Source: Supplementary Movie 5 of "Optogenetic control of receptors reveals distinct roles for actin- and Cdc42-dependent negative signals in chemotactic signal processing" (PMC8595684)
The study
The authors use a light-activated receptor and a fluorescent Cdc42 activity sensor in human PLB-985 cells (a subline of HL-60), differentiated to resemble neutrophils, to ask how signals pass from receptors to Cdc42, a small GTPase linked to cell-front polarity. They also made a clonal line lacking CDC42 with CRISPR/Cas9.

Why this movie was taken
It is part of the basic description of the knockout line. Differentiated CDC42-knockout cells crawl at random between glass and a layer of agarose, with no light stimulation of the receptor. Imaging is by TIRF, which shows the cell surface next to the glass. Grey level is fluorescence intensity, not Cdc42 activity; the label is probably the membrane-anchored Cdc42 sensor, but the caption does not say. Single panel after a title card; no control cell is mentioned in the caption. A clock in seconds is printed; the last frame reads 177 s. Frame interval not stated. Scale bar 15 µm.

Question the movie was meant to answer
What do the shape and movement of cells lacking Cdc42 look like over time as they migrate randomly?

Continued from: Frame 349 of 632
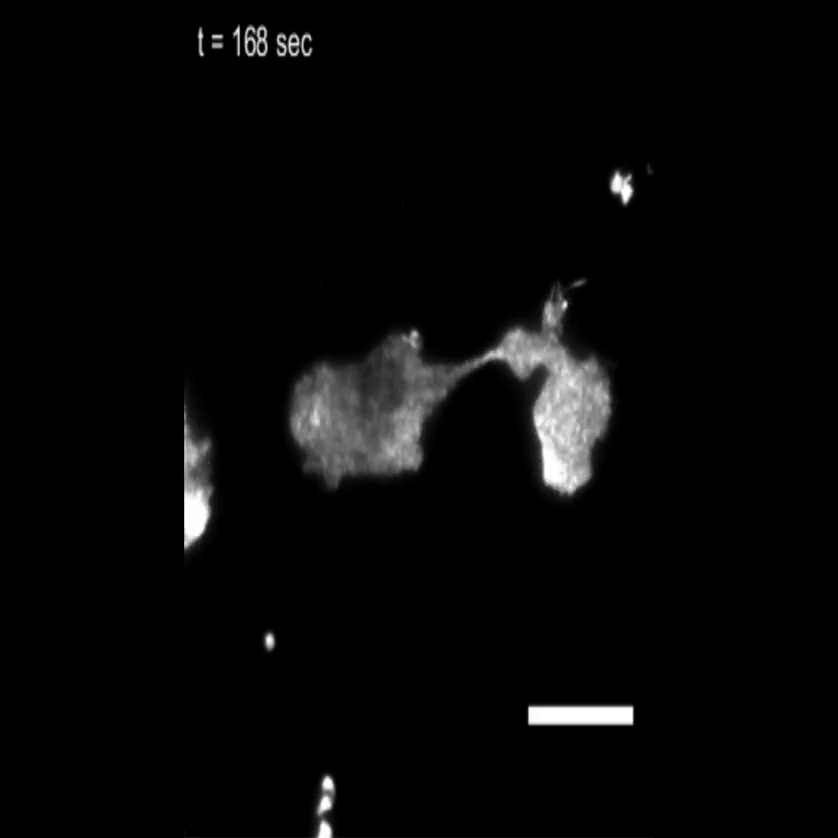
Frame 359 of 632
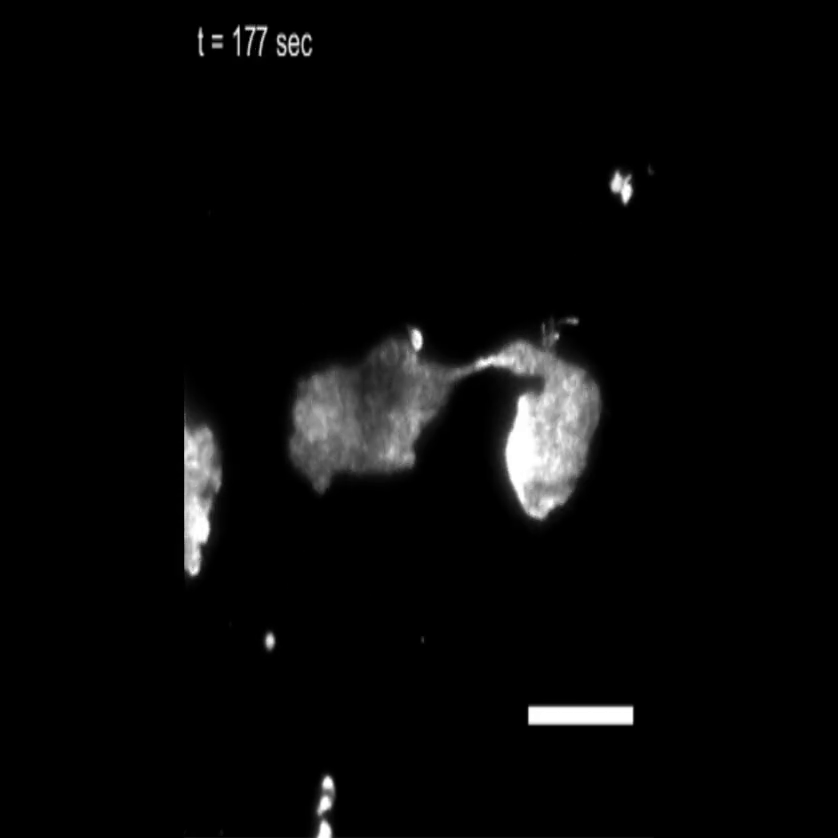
The CDC42-knockout cell's new front consolidates, but turns back toward its own rear body. Its inward flank advances about 4 µm in 9 s and its tip only about 2 µm, while the opposite flank withdraws slightly from 171 s. Protrusion has therefore moved to one side, probably as Rac and Arp2/3-driven actin concentrates there. The smooth flank's brightness suggests close contact or gathered membrane, not Cdc42 activity. The losing lobe shrinks to probable retraction fibres, so the exchange of fronts is complete.

The tether survives even though the front is no longer pulling directly away. The lobe at its front junction flattens, probably feeding cytoplasm into the front or tether, while the thin strand stays connected. The rear body's far margin hardly moves and its inward corner draws back about 1 µm, so the rear is not following. Strong protrusion, an unstable direction and a poorly coupled rear together describe this cell; without a control, that combination cannot be assigned to Cdc42 loss alone.

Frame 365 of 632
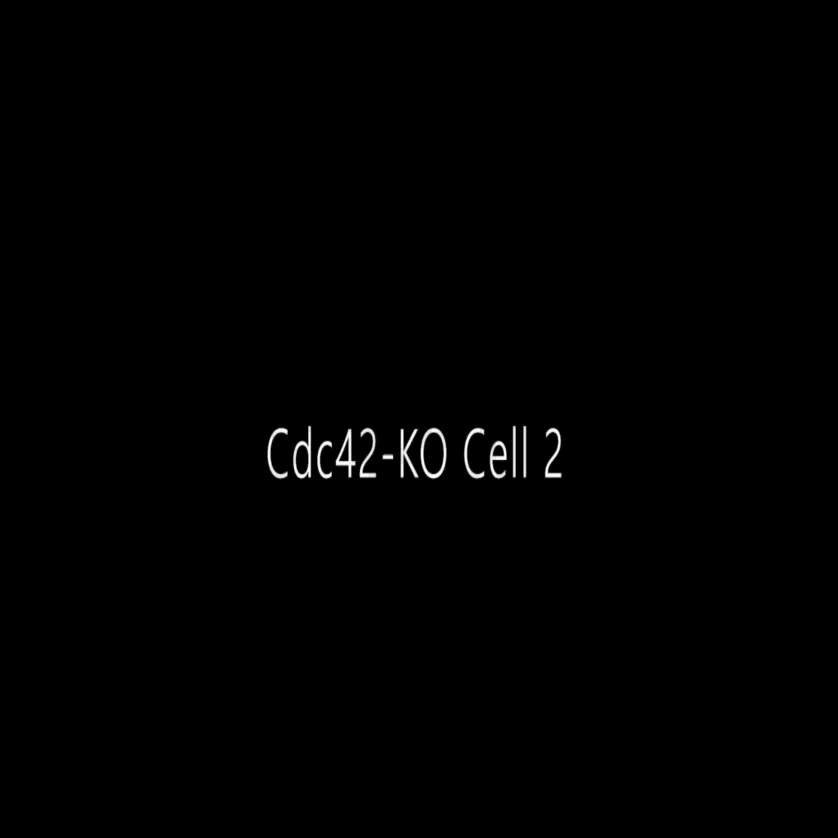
The first CDC42-knockout cell leaves view at 177 s with its tether unbroken, so this movie does not show whether the rear would eventually have let go, the strand would have snapped, or the two bodies would have merged again. A card now announces a second knockout cell, so nothing new about polarity or retraction can be read from this interval.

The second cell offers a test of what the first suggested. If a poorly coupled rear is the common fault, this cell should also trail a slow body on a strand while its front still protrudes strongly. If unstable choice between fronts matters more, lobes should again take turns dominating, with or without an anchored rear. Seeing both would suggest that the two faults travel together in this clonal line, but two chosen cells still cannot give a frequency or, without a control, assign the cause to Cdc42 loss.

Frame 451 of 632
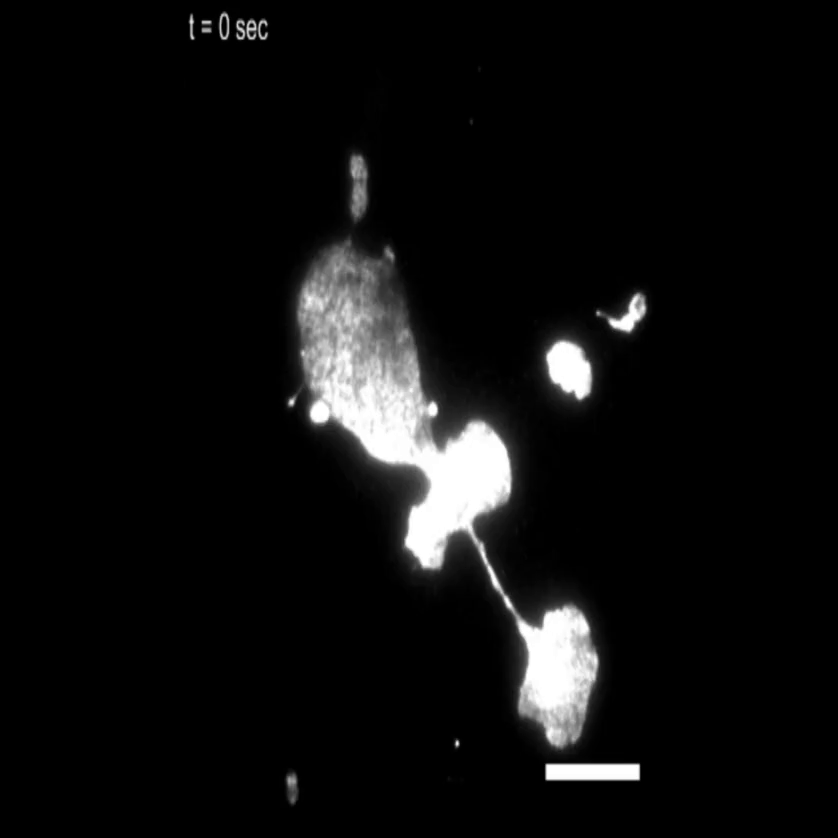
The second CDC42-knockout cell already has a tether when it appears: a strand about 13 µm long and 1 µm wide joins a compact body about 13 µm across to a central mass. That mass continues through a broad neck into a large, dimmer oval region. A thin strand linking spread bodies therefore occurs in both chosen cells, although this one formed before 0 s, so its origin is unseen.

The whole structure spans about 60 µm and covers at least 600 µm² of glass, against about 50 µm and 400 µm² for the first cell, so two cells pressed together at the broad neck are a real possibility. The oval's even, mottled label could mark a thin lamella of the same cell, or a neighbour carrying less label. Small separate pieces nearby may be shed cytoplasm, retraction remnants or other cells.

The central mass has two blunt lobes and the tethered body a broad outer edge, so competing fronts and a lagging rear both remain open. Which parts advance, and whether the oval moves with the central mass, should decide.

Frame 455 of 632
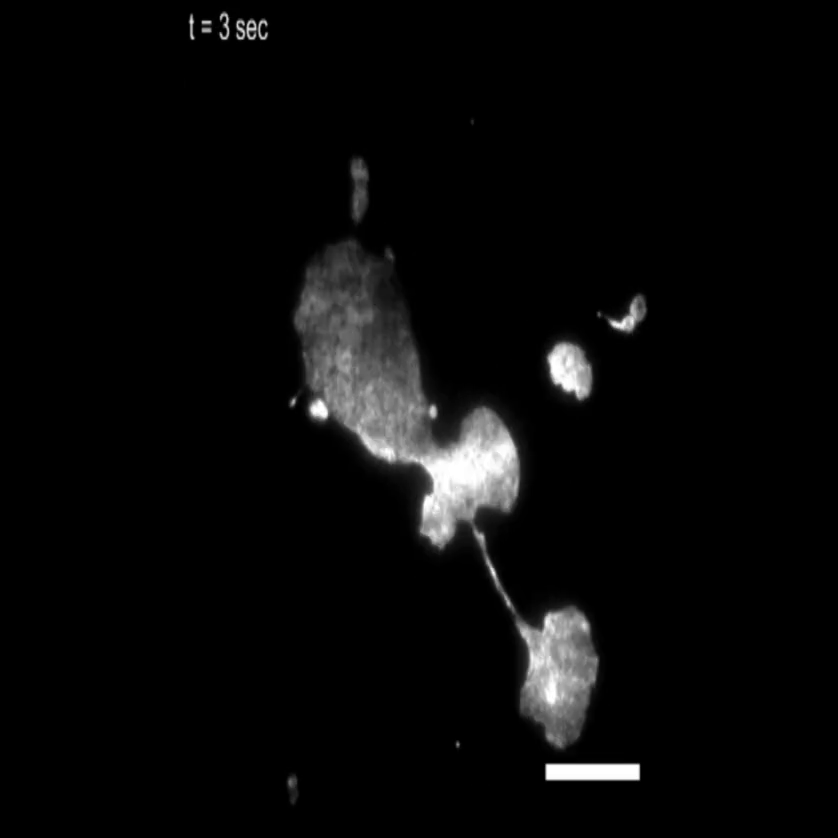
The central mass is concentrating its protrusion into one fan while its other lobe retracts. In 3 s the fan's leading edge spreads about 1 µm outward, away from the oval and the tethered body, and becomes smooth and convex, as expected of Rac and Arp2/3-driven actin. The blunt lobe on the other side of the tether's root draws back about 2 µm and stays ragged, probably by contraction or loss of actin support. As in the first cell, one lobe gains as another loses, although 3 s cannot show whether the lead will last.

The tethered body keeps its outer edge in place, and the strand stays about 12 to 13 µm long, so the fan's spreading is not yet visibly stretching it. The oval also barely shifts, leaving its identity open. The dimming affects even separate fragments, so it is an imaging or bleaching effect rather than membrane leaving the glass.

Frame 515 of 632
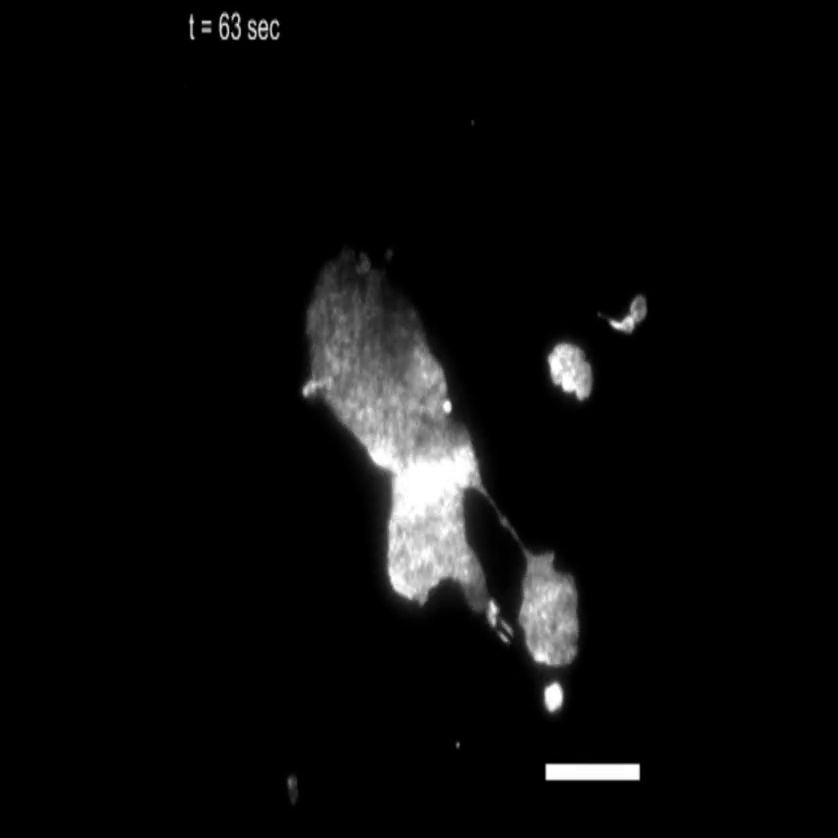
The second CDC42-knockout cell makes a new tether from a front and reabsorbs its old one. The fan turns past the tether's root and crawls away while the central mass stays put. Their neck thins from roughly 5 µm at 21 s to a strand less than 1 µm wide by 33 s, so here a tether forms as a front leaves its cell body.

The originally tethered body reverses. A bud at its tether junction at 9–12 s grows into a smooth, broad front that advances back along the strand, while its old outer portion collapses into fibres and a bright piece, probably shed cytoplasm. The departing front runs up against that portion from about 39 s; a dark seam separates them at first, but some exchange cannot be excluded. A body simply reeled in should taper, so protrusion probably contributes. It touches the central mass at 51 s and by 63 s joins it broadly and that tether is gone, suggesting that linked parts can recombine.

The tethered body is therefore no passive rear, so independently protruding fronts explain this cell better than a lagging rear alone. The oval draws in the small piece at its far end, suggesting retraction there, but it could still be a neighbour.

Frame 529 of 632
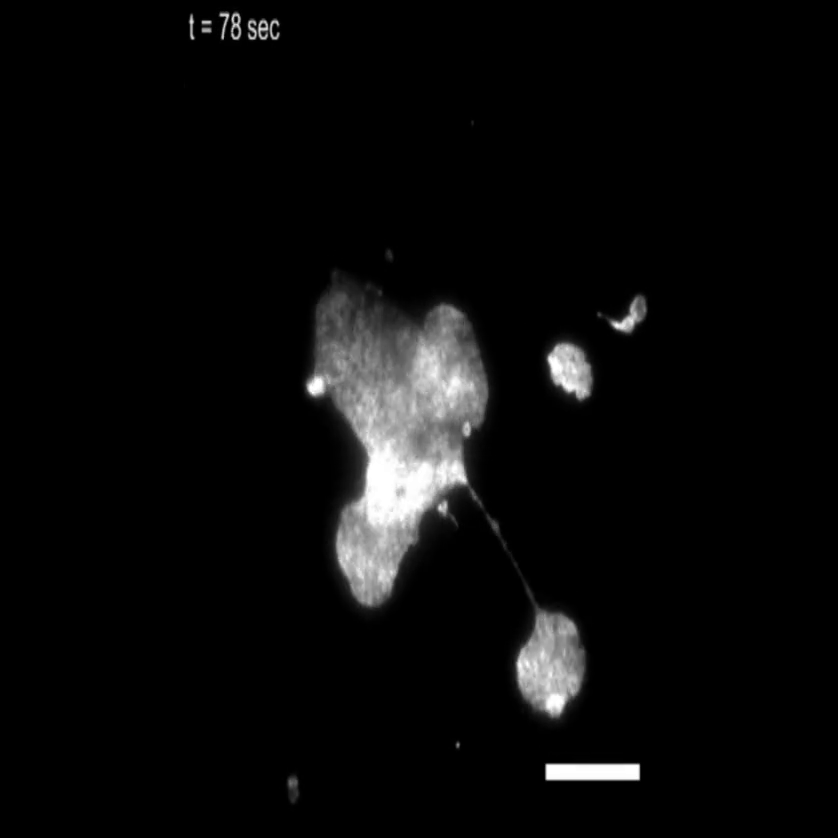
The cell's departing front now moves like a small, well-polarised cell that cannot release its tether. The front's body advances about 5 µm in 15 s, and its ragged rear smooths and keeps pace, so it probably contracts locally. The strand lengthens from about 11 to 16 µm, most of it beyond a nearly stationary bead, toward the departing body, either because the bead is anchored and that segment stretches or because membrane is paid out from that rear. The strand dims by about a quarter per micron while free particles do not, so it is probably thinning below what the microscope resolves or lifting off the glass, and stretching explains much of the gain. The front keeps moving without visibly pulling the central mass. It also runs onto the bright fragment; uptake cannot be shown.

The recombined body drops one prong, whose thin remnant recoils about 13 µm, while its other lobe swings sideways and becomes smooth and convex. The oval, meanwhile, pushes a rounded lobe about 6 µm from its flank as its far end draws back, although this could be the central mass spreading beneath a neighbour. If the parts belong to one cell, it runs three fronts at once, favouring poorly integrated protrusion over globally weak contraction.

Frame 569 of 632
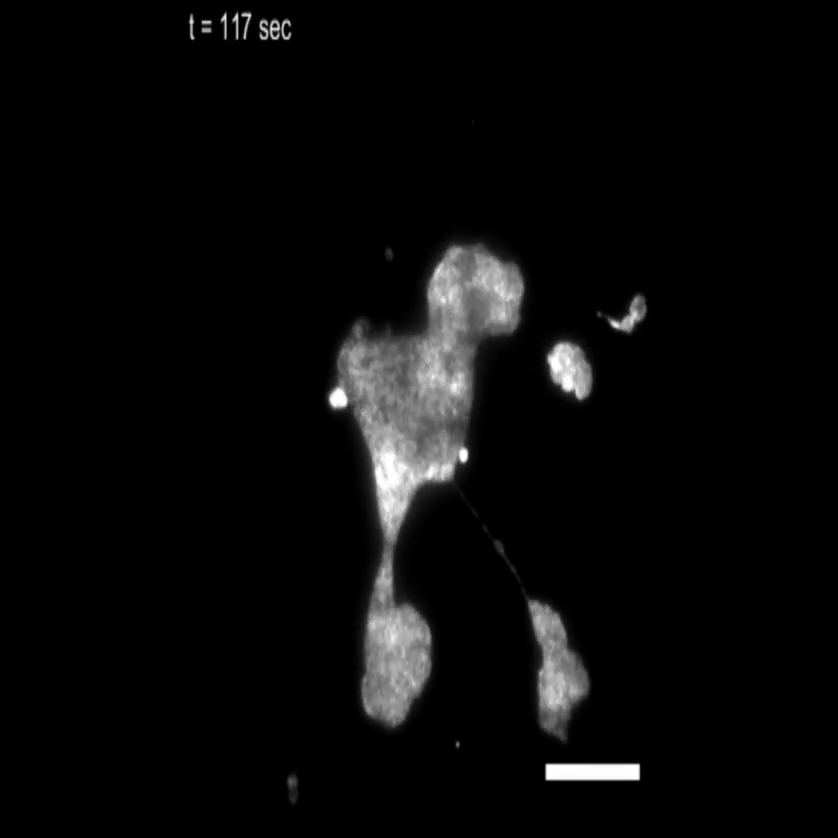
The second cell is making another narrow connection by the same route as before: a front leaves and drains its link to the body. The recombined body's smooth lobe advances about 11 µm in 39 s, and its neck, about 7 µm wide at 87 s and 3 µm at 105 s, pinches to 2 µm by 117 s. The central mass tapers toward it, so cytoplasm probably flows into the lobe while its root stays anchored.

The oval's flank squares off by 90–96 s, then grows a lobe in nearly the opposite direction, about 6 µm beyond its earlier edge, while its far prong shrinks. The boundary with the central mass has largely faded, making one cell with opposed fronts more plausible, though overlapping neighbours remain possible.

The departing body stops behaving as a stable small cell, which qualifies my last note. A bud appears at its tether junction by 90 s and enlarges, while its outer end narrows to a point, resembling the earlier reversal at its start. The strand reaches about 19 µm by 90 s at its dimmest, then shortens to about 16 µm and bows slightly, so it probably carries little tension by then.

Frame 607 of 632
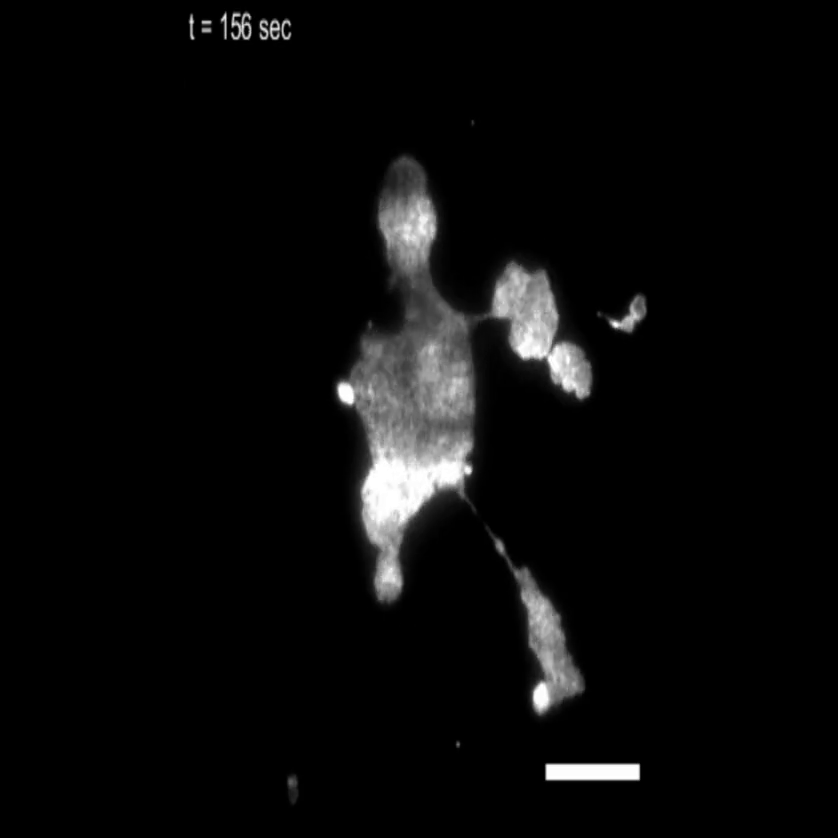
The second CDC42-knockout structure shifts its activity: both earlier departing parts turn back while two fronts leave the oval's side. The oval's lobe splits by 123 s. One branch extends its tip about 8 µm, and the other crawls sideways, its stalk thinning from roughly 3 µm at 129 s to 1 µm by 150 s. This new tether forms as sister fronts diverge, and unlike in the first cell neither has collapsed by 156 s. The sideways body then spreads back to meet the isolated fragment; whether they fuse is unclear.

The recombined body's lobe does not complete the departure I described: its tip retracts about 11 µm and the central mass swells and brightens, probably taking back cytoplasm. The departing body narrows as its outer end collapses, leaving a bright knob, and its strand shortens from about 16 to 12 µm, probably by renewed protrusion or recoil. The strand brightens as it shortens, as if thickening when stretch is released, though closer contact with the glass would look the same.

The timing fits shared resources in one cell, but a persistent brightness step still permits two neighbours.

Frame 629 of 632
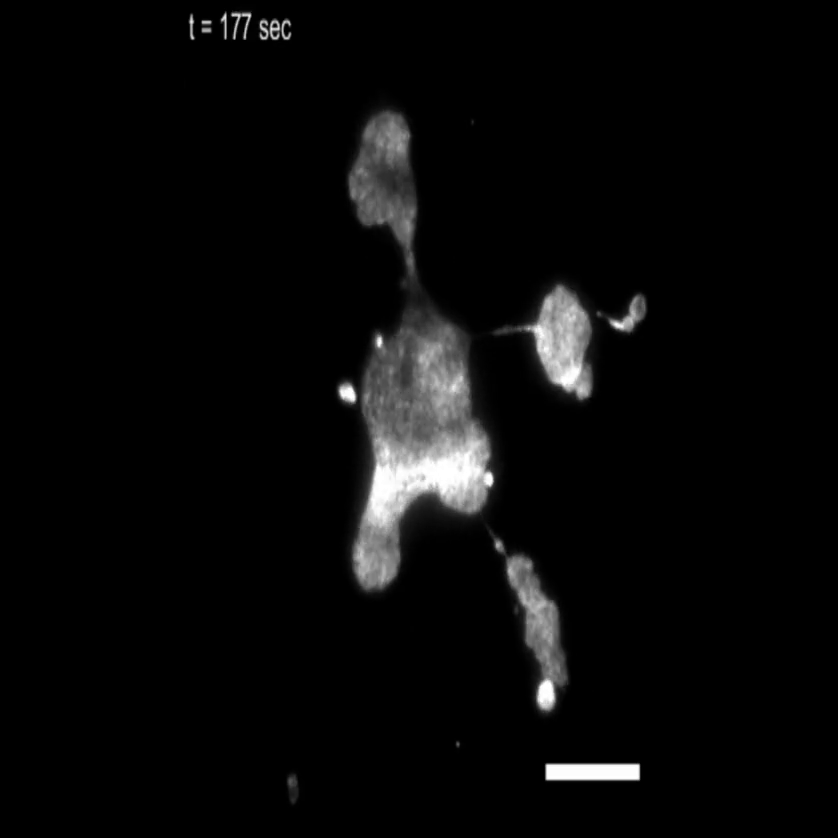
The second CDC42-knockout structure ends with several fronts active at once. The oval's leading branch advances about 4 µm in 21 s while its neck narrows from roughly 5 to 1.5 µm, making a further tether as it drains. Its sideways sister moves away too, stretching its strand from about 4 to 10 µm. This sister overlaps the isolated fragment but keeps a boundary, so fusion or uptake is not shown.

The central mass also renews protrusion: its old prong retracts, then a broader lobe grows beside it, while another swells at the tether root. Both sides of the structure are therefore active together, and competition for shared resources looks weaker. The lower body's near end buds as its outer end shrinks, so both sides shorten that tether from about 12 to 6 µm.

Protrusion and local retraction persist without Cdc42, but their integration fails, probably differently in each example: mostly poor rear coupling first, multiple fronts here. Two cells in contact remain possible here, and no control ties either pattern to Cdc42 loss.

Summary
Neutrophil-like cells crawl by pushing out an actin-driven front, probably through Rac and Arp2/3, and contracting the rear with myosin; one front must dominate and the rear must follow. Both chosen CDC42-knockout cells protrude and retract vigorously, but integrate these actions poorly.

In the first cell, the front outruns a slow rear body and the neck thins to a tether under 2 µm wide by 24–30 s, then under 1 µm by 51 s, as the cell stretches to about 52 µm. The front divides; one lobe leads at 117 s, then collapses by 168 s as its rival takes over. The tether survives to 177 s.

The second structure starts tethered and spans about 60 µm. A new front leaves a strand under 1 µm wide by 33 s, while the old tethered body crawls back and rejoins by 63 s. Further narrow connections form around 117, 150 and 177 s, some parts turn back, and several fronts are active at the end. It may be two touching cells.

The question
The movie answers partly. These CDC42-knockout cells are elongated and multi-lobed, with spread bodies joined by strands about 0.5–2 µm wide. Protrusions are broad and fast, but change direction, split, exchange dominance or reverse, so movement is poorly coordinated. Frames 181–233 show a tether forming behind a front whose rear lags; 299–359 show front exchange; 455–515 show recombination; 529–629 show repeated tethers and multiple fronts. Protrusion and local retraction therefore persist without Cdc42. In the study's companion movie, one control cell stays compact, about 25–32 µm long, and brings its short tail along as it travels, while two knockout cells become lobed and repolarise. In other work, depleting Cdc42 in PLB-985 cells also gave several simultaneous protrusions (PMC11795228). Both agree with a role for Cdc42, but two cells selected for this phenotype give no frequency, and without rescued cells the movie cannot show that Cdc42 loss causes the tethers. The second structure's cell number remains uncertain.

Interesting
1. Tethered parts behave semi-independently: one reverses and rejoins (9–63 s), another crawls away, then turns back. Polarity may be organised locally. In other work, anuclear neutrophil cytoplasts can migrate (PMC13419584, a preprint), but anucleate pieces cut from human leukocytes mostly blebbed while nucleated pieces made lamellipodia (PMC4552846), so smooth fans on every part raise the question of what each contains. Confidence is moderate, because two cells may touch. Nuclear and microtubule labels, plus laser cutting of the strand, would test this.

2. A strand lengthens from 11 to 19 µm between 63 and 90 s, dims as it does so, then brightens again as it shortens to 12 µm by 156 s. This looks more like one piece of membrane being stretched and relaxed than membrane freely fed in, although lifting off the glass would also dim it. Confidence is high for the length change, low for the mechanism. Tension probes, photobleached marks and a label for strand volume would test it.

3. In the first cell, one front grows as its rival collapses (135–168 s). In HL-60 cells with split fronts, stretching weakens both until one retracts (PMC10150694), and tension limits secondary fronts (PMC4900667); the second cell's simultaneous fronts suggest that thin tethers may transmit too little tension to choose between them. Confidence is high for the exchange, low for its cause. Rac and myosin reporters with local light-driven Rac activation, in knockout, wild-type and rescued cells, would test it.

